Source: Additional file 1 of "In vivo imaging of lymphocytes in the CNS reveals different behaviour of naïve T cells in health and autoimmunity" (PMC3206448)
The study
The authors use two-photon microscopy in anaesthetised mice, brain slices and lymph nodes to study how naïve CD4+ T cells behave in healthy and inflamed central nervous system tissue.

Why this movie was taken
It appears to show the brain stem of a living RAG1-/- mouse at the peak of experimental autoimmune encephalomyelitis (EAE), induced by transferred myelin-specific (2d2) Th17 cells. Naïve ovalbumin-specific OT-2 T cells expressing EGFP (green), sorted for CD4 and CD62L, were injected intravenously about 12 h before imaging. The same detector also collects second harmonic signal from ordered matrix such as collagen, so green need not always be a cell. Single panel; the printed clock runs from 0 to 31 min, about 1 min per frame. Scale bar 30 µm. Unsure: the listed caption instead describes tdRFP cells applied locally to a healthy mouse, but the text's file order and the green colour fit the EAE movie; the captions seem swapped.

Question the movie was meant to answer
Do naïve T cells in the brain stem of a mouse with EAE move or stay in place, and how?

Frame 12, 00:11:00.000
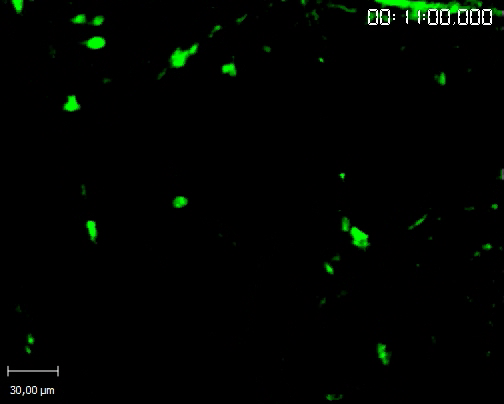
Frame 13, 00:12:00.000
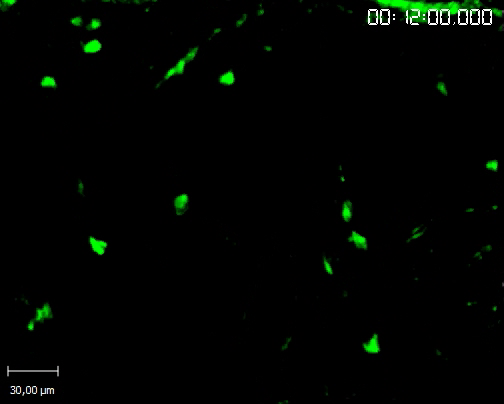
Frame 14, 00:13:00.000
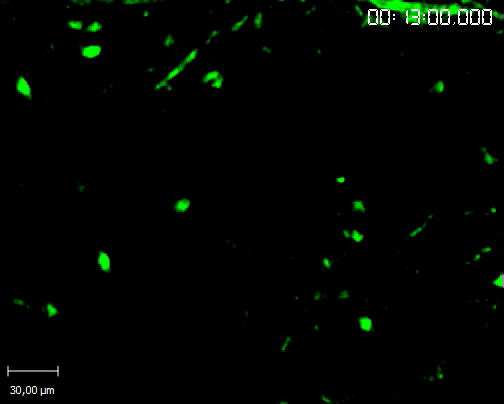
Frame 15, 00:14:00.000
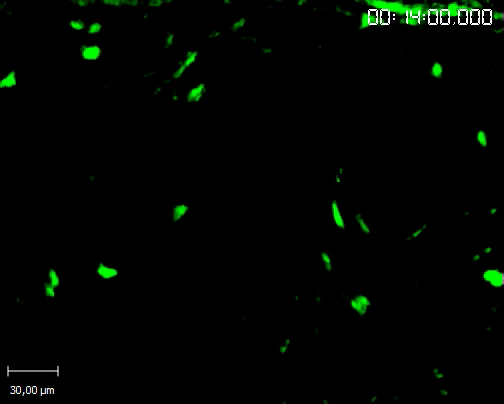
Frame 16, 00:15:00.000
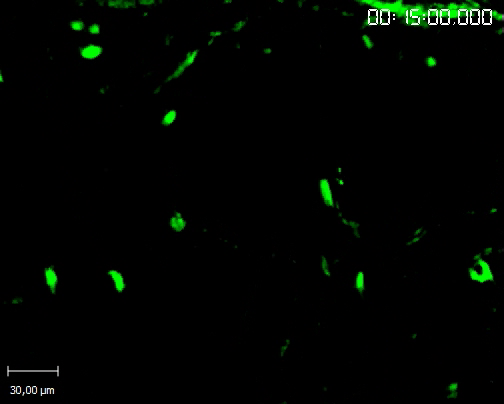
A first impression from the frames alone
Several cells use the same narrow corridor one after another. At least two, probably three, OT-2 cells pass within roughly 10-15 µm of the same fleck, one behind another, on nearly the same heading. A leading cell seems to continue as the two-lobed and three-cornered cell and leaves at the band by about 25 min, while the long-run cell follows. Notes mention a shared heading, but repeated use of one lane is stronger evidence for a local track. At 30-31 min beaded strands brighten along part of this lane, though they could be slivers of cells. In infected brain, CD8 T cells travel along reticular fibres (background note, PMC5063845); whether naïve CD4 cells do this here is inference.

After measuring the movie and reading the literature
Shared T-cell lane is no better than chance
In one movie of inflamed mouse brain stem, one naïve T cell passes close to a fixed bright fleck and one or two others pass about 12-15 µm from it within minutes, but their paths overlap no more than randomly shifted tracks do, so the movie does not show a narrow lane used by cell after cell.

The claim needs three tests. Path overlap against shifted tracks was run and does not support it. Depth separation, and separate matrix or vessel signal, cannot be run on this file.

A repeated path would point to a local track in the tissue; a common heading alone would not. One cell is beyond doubt. Cell C enters at the lower edge at frame 9 and runs nearly straight at 11 µm/min, passing 5.7 µm from the fixed fleck. Drift of up to 25 px was removed first. Ahead of C are one or two cells on broadly the same heading (105-141°), passing 12 and 15 µm from the fleck. So a loose sequence is seen, but only 1 of 3 candidates comes within 10 µm. The companions lie a median 11-12 µm from C's path, and the cell leaving near the top edge 19.5 µm. Joining that cell to the earlier leader needs a 25 µm step, against a maximum of 16.1 µm on clean long tracks.

Randomly shifted companions overlap C as much in 13-37% of trials; all automatic tracks, unpicked, give p 0.24-0.51. Simulated lanes with a 3-6 µm spread were found in 75-100% of runs, but a 10 µm spread in under half. A narrow lane is therefore unlikely and a loose one remains possible.

Two measurements point the other way. One dim object descends within 5.5 µm of C's path, and adding it and cell E lowers p to 0.016-0.07. Both were picked for closeness, and the descending object opposes the claimed heading. Across the field, 7 of 9 long tracks lie within 30° of one axis, running both ways. That could mean tissue texture or fibres, which is untested. Visible fixed signal does not follow C's path: 4% of it, against 6% by chance. The strands at 30-31 min appear as the whole field brightens.

The other movies cannot repeat the claim (0 of 2). File 3 shows one cell moving about 39 µm along a fibre with none following; File 2's cells scarcely move.

The source paper already reports that naïve T cells partly migrate along inflammation-induced fibres. Only serial use of one lane would be new, and this movie does not establish it. Chance crossings among cells sharing an axis is the best reading, about 70% likely.

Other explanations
1. A local fibre or other scaffold carries several cells. About 20%. For: C is straight for about 177 µm net; one object descends within 5.5 µm of its path; the paper shows fibre-linked migration. Against: visible fixed signal does not follow C's path (4% against 6% by chance, p=0.54); companions do not overlap C beyond chance. A fibre below the display threshold is not excluded: Methods say the threshold was raised for tracking to exclude SHG.

2. Perivascular space or vessel wall as lane. About 8%. For: activated CD4 cells are vessel-associated in brain slices in this paper. Untestable here: no vessel channel.

3. One cell counted twice, or slivers and fixed matrix taken for followers. About 40% as a contributor, not exclusive. For: blob areas change 10-fold and the A to A1 jump exceeds any clean step. The beaded strands at 30-31 min appear as the whole field brightens (mean 1.8-2.1 in f29-30, 3.2-3.6 in f31-32) and fixed flecks elsewhere appear too. Against: A, B and C are separate blobs in f15-16.

4. Drift making paths coincide. Rejected: corrected, and the fleck stays fixed.

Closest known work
Nearest: PMC3206448 (opened; source). Naïve OT-2 cells partly migrate along inflammation-induced fibres in EAE. Same cells and tissue. Only serial use of one path would be left as new, and that is not supported here.

PMC5063845 (passages opened): review. Th1 cells in dermis follow ECM fibres; CD8 cells traffic along reticular fibres in Toxoplasma-infected brain; T cells use the stromal network in lymph nodes. Different cells or tissues.

PMC7907143 (passages opened): fibres as substrate for T cells in infected brain; cites SHG fibres in EAE. Infection model.

PMC4865483 and PMC2933709, passages opened: lymph node T cells and the reticular network. Different organ.

PMC7393769 (search result only): CD4 cells and fibronectin in inflamed skin.

None of the passages read describes naïve CD4 cells repeatedly using one brain path; whole papers other than the source were not read.

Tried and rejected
Automatic linking split the crowded region, so A, A1 and B were assembled by hand; their links are uncertain. A File 3 tracker missed the plainly moving arrowed cell, so its null was discarded and objects along the fibre were listed instead. File 2's first displacement (median 10.8 µm) was mostly common drift, corrected in a check. The overlap set with E and the descending object (p 0.016-0.07) was not accepted because it was chosen for closeness. Whether Fig 5A is the same field with matrix shown could not be established by eye.

